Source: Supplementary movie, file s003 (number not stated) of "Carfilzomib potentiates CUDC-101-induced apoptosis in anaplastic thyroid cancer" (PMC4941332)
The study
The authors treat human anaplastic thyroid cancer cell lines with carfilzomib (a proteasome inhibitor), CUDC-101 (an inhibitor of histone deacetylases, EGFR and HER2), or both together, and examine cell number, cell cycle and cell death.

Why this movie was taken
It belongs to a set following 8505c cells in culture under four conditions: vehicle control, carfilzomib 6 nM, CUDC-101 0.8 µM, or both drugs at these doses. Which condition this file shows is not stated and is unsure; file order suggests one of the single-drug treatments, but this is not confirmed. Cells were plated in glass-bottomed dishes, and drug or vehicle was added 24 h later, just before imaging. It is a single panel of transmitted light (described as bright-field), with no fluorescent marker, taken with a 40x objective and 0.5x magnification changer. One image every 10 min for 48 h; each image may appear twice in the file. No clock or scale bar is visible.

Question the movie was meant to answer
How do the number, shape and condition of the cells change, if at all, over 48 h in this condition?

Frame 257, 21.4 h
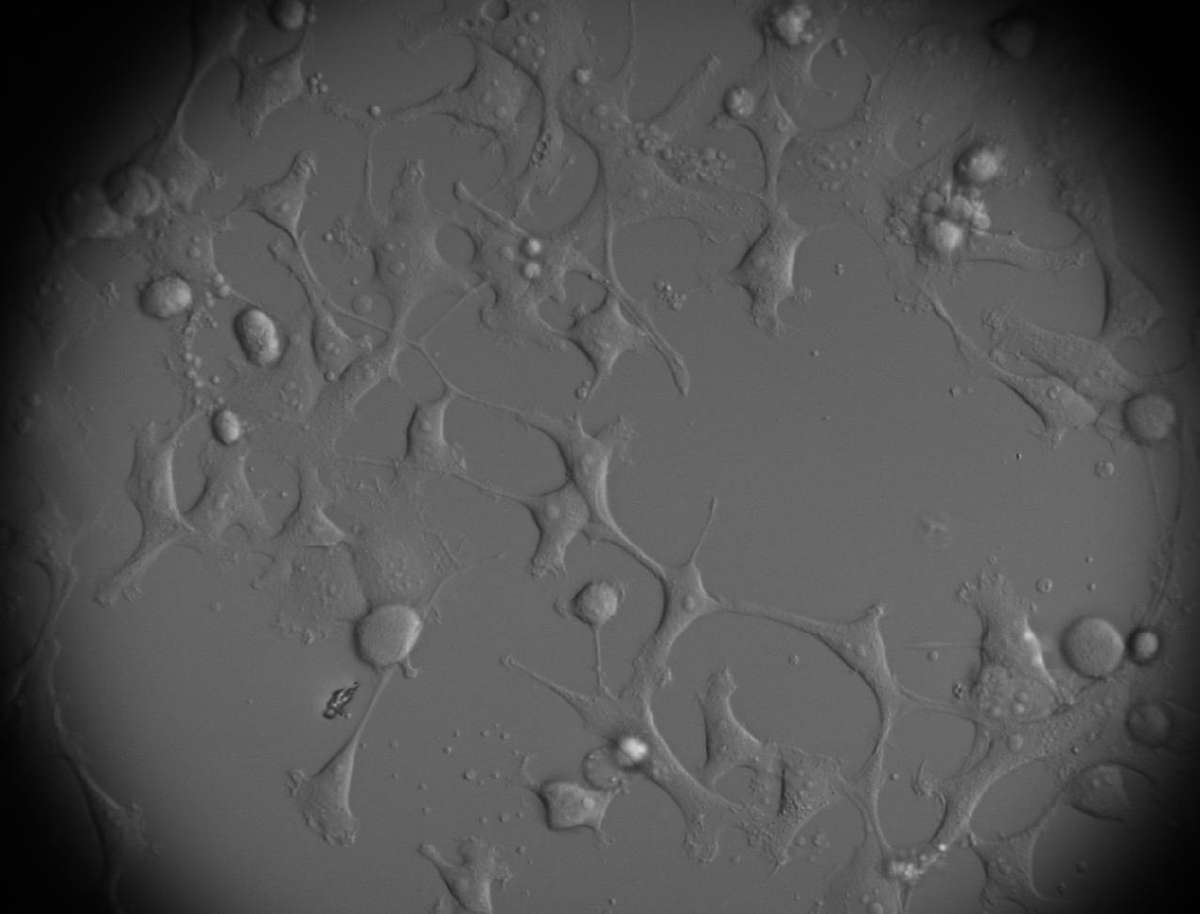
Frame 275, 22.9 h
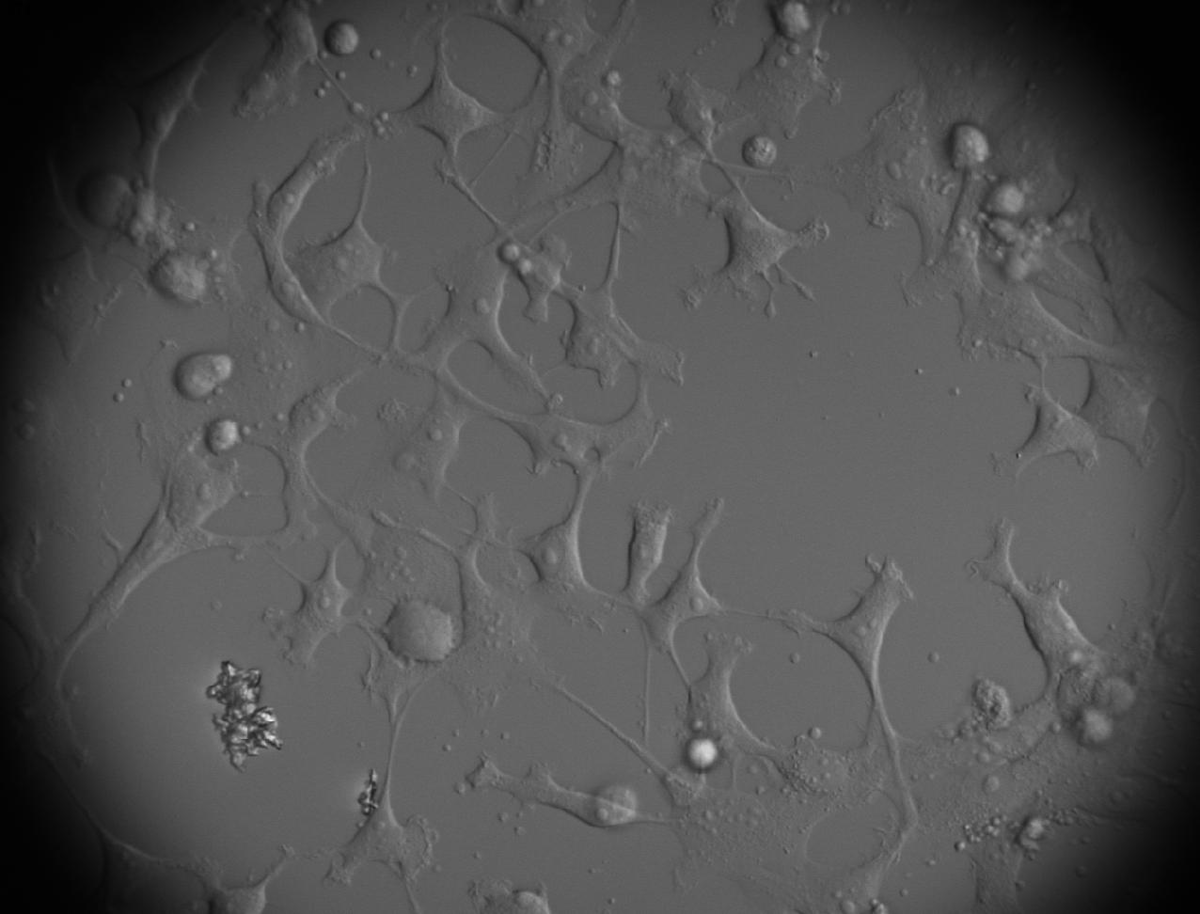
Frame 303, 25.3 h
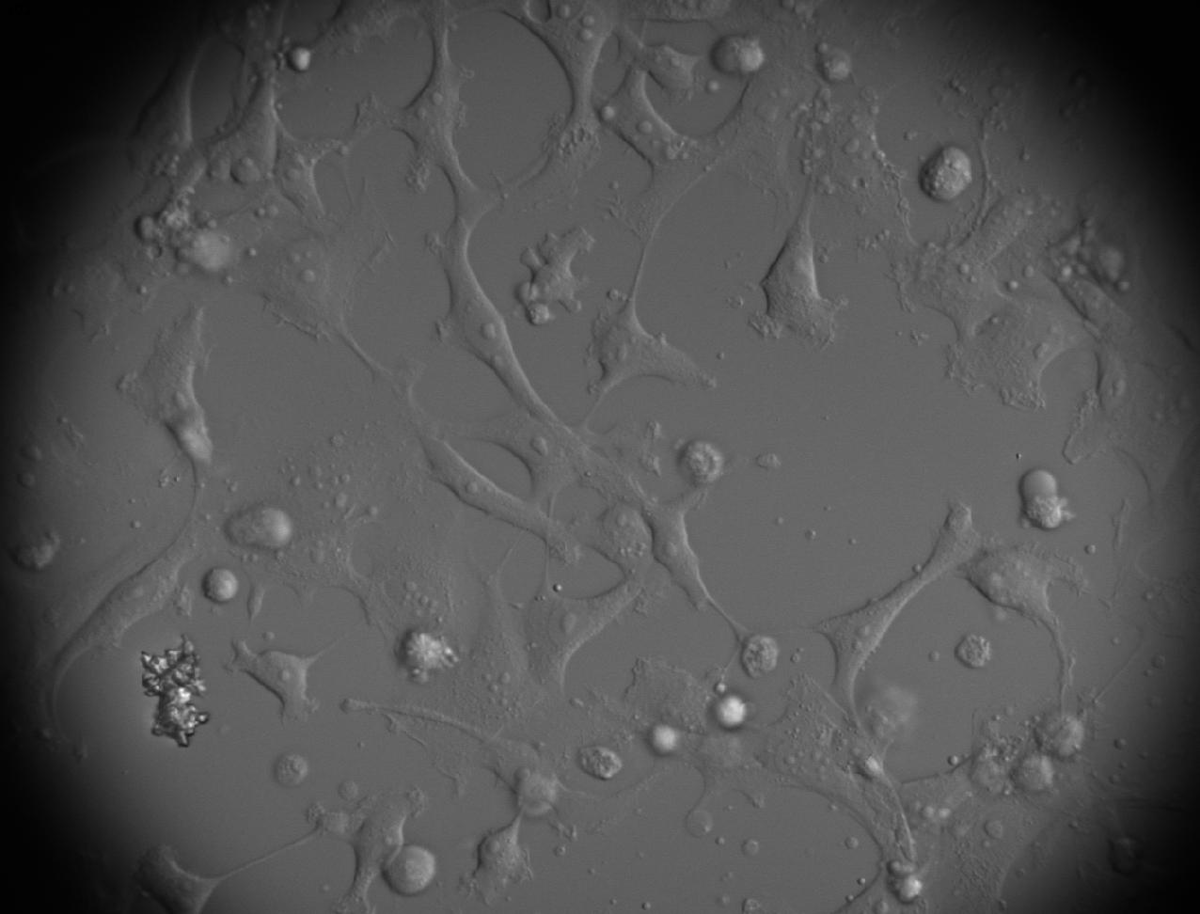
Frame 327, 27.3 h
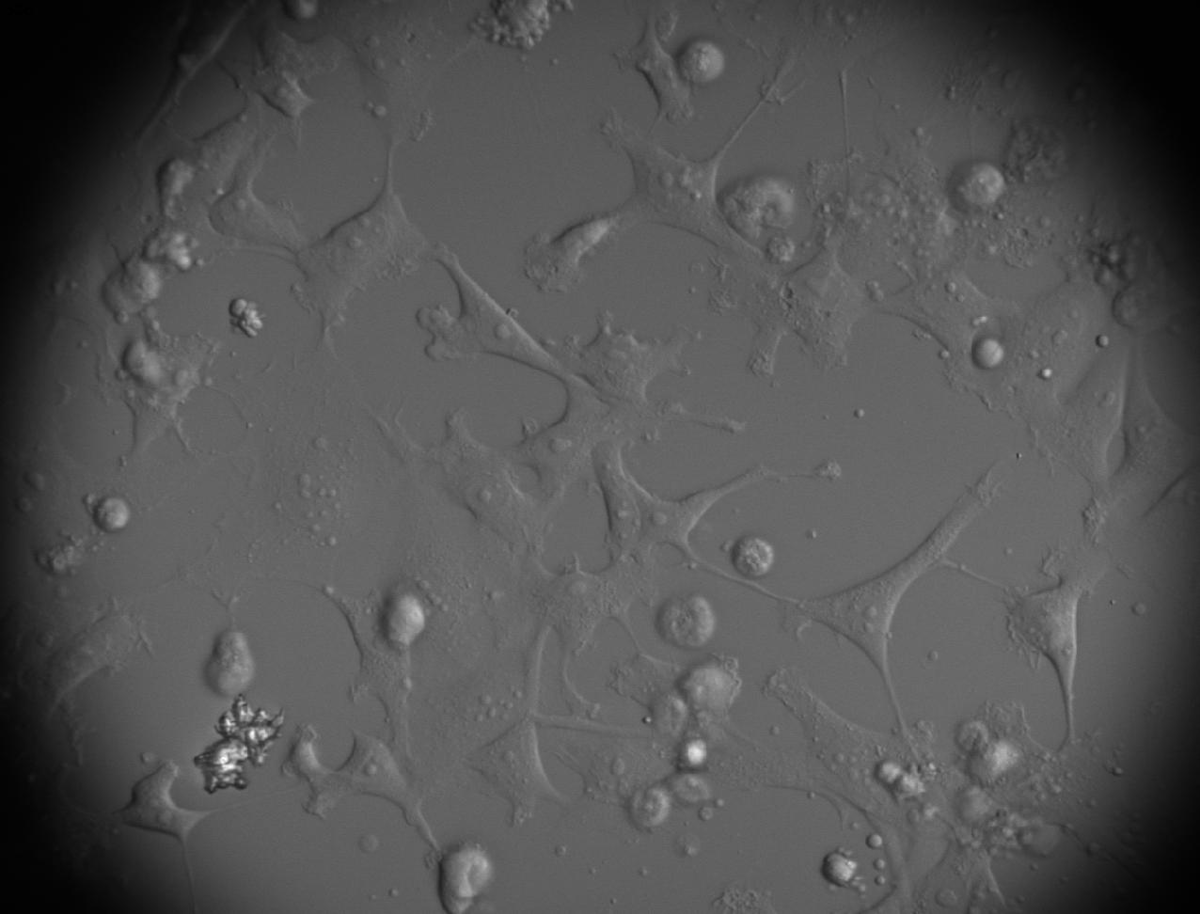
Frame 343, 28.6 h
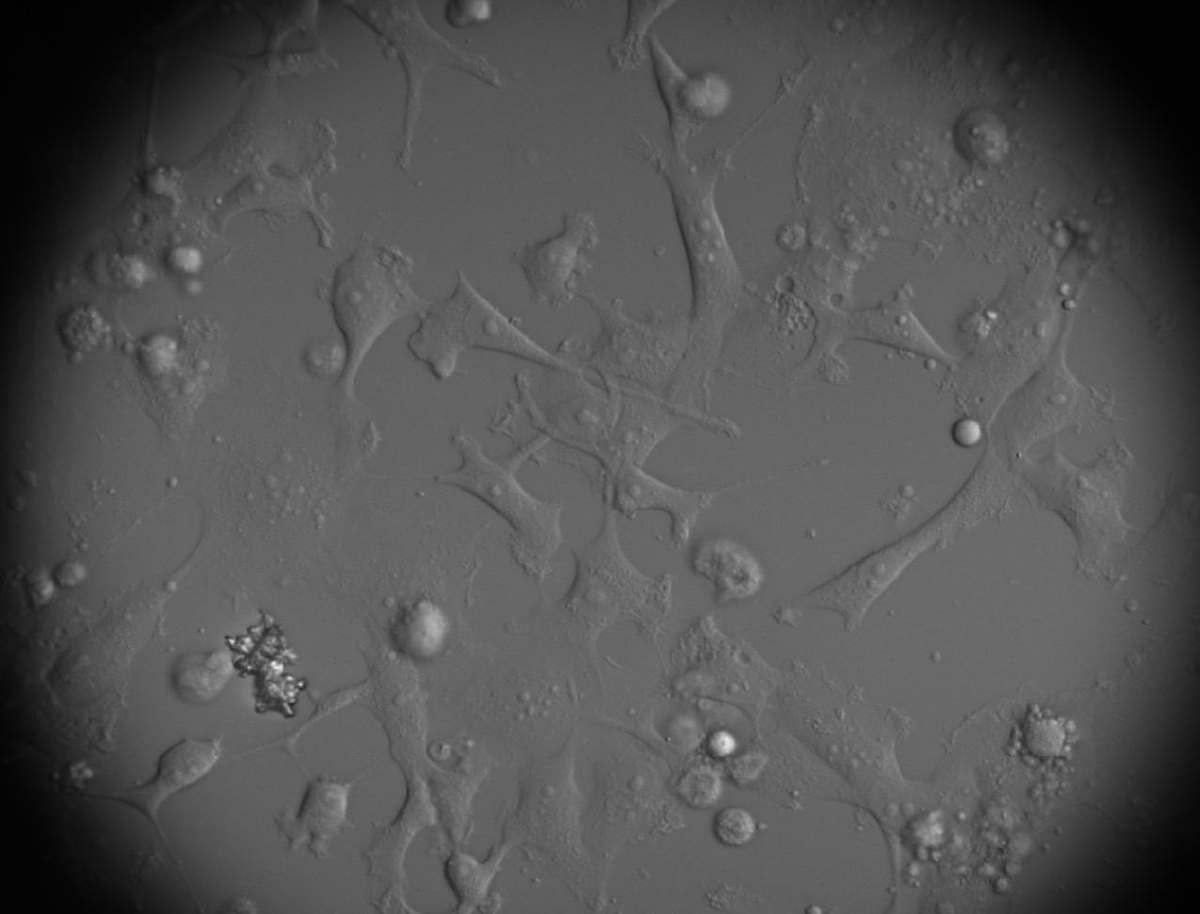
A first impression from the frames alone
Coverage may recover through a few very flat, apparently giant cells with many nucleolus-like bodies, not through reversal of the retraction. Seen: the left-centre area is largely bare until about 20.5 h. A rounded cell visibly wider than earlier spheres (compare 12.3 or 14.9 h) then flattens by 21.4 h into extremely thin, broad cells. Clusters of several small round domes mark these cells. Two clusters are distinct at 27.3 h, and one in about the same place can be followed at intervals from 34.2 to 45.2 h, with no rounding or division in the sampled frames. Similar multi-dome broad cells were present at 0 to 6.9 h, so the type is not purely induced. Inference: the domes could be multiple nucleoli of polyploid or multinucleated cells, or micronuclei after an abnormal mitosis, and the large sphere would fit a polyploid mother. This competes with the summary's idea that retracted cells regained adhesion, because area would rise without many new cells. Vesicle clusters would look similar.

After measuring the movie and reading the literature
A giant cancer cell divides; daughters spread wide
In a thyroid cancer culture whose film matches the CUDC-101 panel, the one large rounded cell followed here did not simply flatten but divided into at least two thin cells, which by rough tracing then spread several-fold; similar giant cells occur without drug, and whether the drug causes the spreading was not tested.

The first reader saw a large sphere flatten into thin many-domed cells that filled a bare area without division. The broad cells are real; their origin was misread, and their role in restoring coverage is only partly supported.

Limits first. There is no DNA or nucleolar marker, giant frequency was not compared with vehicle, and coverage could not be split into number and area. One lineage was followed.

At full time resolution the sphere is a dividing cell. A flat multi-dome cell rounds by f234, stays round until f247, breaks into lobes at f248-251 and becomes two flat cells by f253-256. Rounding lasts about 65 min at the 5 min step implied by Fig 1; Methods give 10 min. The sphere at 21.4 h is a different cell, which rounds at f252-254, never divides and dies. So 1 of the 2 rounded cells here divided. The two dome clusters at 27.3 h are the daughters.

Both daughters spread: about 6,500 and 8,500 px2 at f256, 15,000 each at f303, roughly 29,000 and 33,000 at f409, against 10,500 for the mother before rounding and 3,400-10,200 for five neighbours (rough traces). Neither was seen to divide, but sampling steps near one rounding time could miss it, and late identity is uncertain because dome number changes (f409, f541).

Several measurements speak against giants as the sole cause of recovery. The window rose from 0.50 to 0.67 before the division, and fell from 0.90 at f361 to 0.69 at f433 while the daughters were largest. Ordinary cells moved in and, by eye, outnumbered multi-dome clusters about five to one at f361. Vehicle and carfilzomib fields also fill.

The domes are most likely nucleoli in one large nucleus, since a single oval rim surrounds the cluster in some cells. Micronuclei remain open because cleavage showed more than two lobes.

The cell type is not unique to the drug: vehicle has rounded cells up to about 110 px and flat giants of 17,000-23,000 px2. A drug contribution to spreading fits the fall in S phase and flat cells under another HDAC inhibitor, but is untested.

The passages read in the paper do not mention this. The nearest report is abnormal division with viable daughters in another ATC line; drug-associated flat giants are known in A549. What remains new is one lineage with spreading daughters: a new case of a known kind. H2B and fibrillarin imaging with DNA content, against vehicle, would settle it.

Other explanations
1. Mitotic slippage (round, then flatten undivided) for this sphere: contradicted by f248-256 (0.03).
2. Micronucleated daughters after a multipolar or failed segregation: open (0.25). For: three or more lobes at f249-251; small scattered domes at f255-262. Against: the mother already had several domes; a single rim surrounds clusters in comparable cells. Needs a DNA marker.
3. Domes are lysosomes, vacuoles or lipid: 0.1-0.15. For: dome number is not constant later (f409, f541). Against: central, few, distinct from fine perinuclear granules.
4. Gap filled by re-spreading or immigrant ordinary cells: a substantial contributor (0.6). For: rise before the division, ordinary cells moving in, coverage not following daughter area.
5. Wholly drug-induced giant state: 0.1; vehicle has giants, and frequency was not tested.
6. Late clusters are other cells and not the daughters: 0.2 after f409.
7. Focus or drift artefact: 0.02; substrate debris spots hold position and edges are sharp.

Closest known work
Nearest: PMC4773363 (opened): live imaging of another untreated ATC line, SW1736; one cell divides into four viable daughters, one becoming binucleate. Same: abnormal division with viable daughters in ATC. Left as new here: only the several-fold spreading of a giant cell's two daughters into bare area, in 8505c under CUDC-101, one lineage.
PMC6199859 (opened): staurosporine flattens A549 cells into non-dividing polyploid giants. Same: extreme spreading. Differs: drug, line, no preceding division.
PMC6270308 (opened): valproate, an HDAC inhibitor, gives large flat senescent hepatoma cells. Same: drug class and shape. Differs: line, days of treatment, no tracking.
PMC4496203 (opened): CUDC-101 in ATC lowers S phase, raises G2/M and p21; returned passages mention no giant cells.
PMC6721694 (abstract only): heat-induced polyploid cells divide multipolarly with origin-dependent fates.

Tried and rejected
Texture coverage rises in vehicle and stays flat across the combination field, but counts debris and cannot separate cells; its thresholds differ per movie. Temporal-variance maps gave no clean borders between flat giants, so areas are hand-traced, worst at f409. A split into cell number and area per cell failed. By-eye nucleus counts are unblinded and not used as rates. Following the vehicle giant sphere did not resolve its daughters. A check gave no output and is not used.

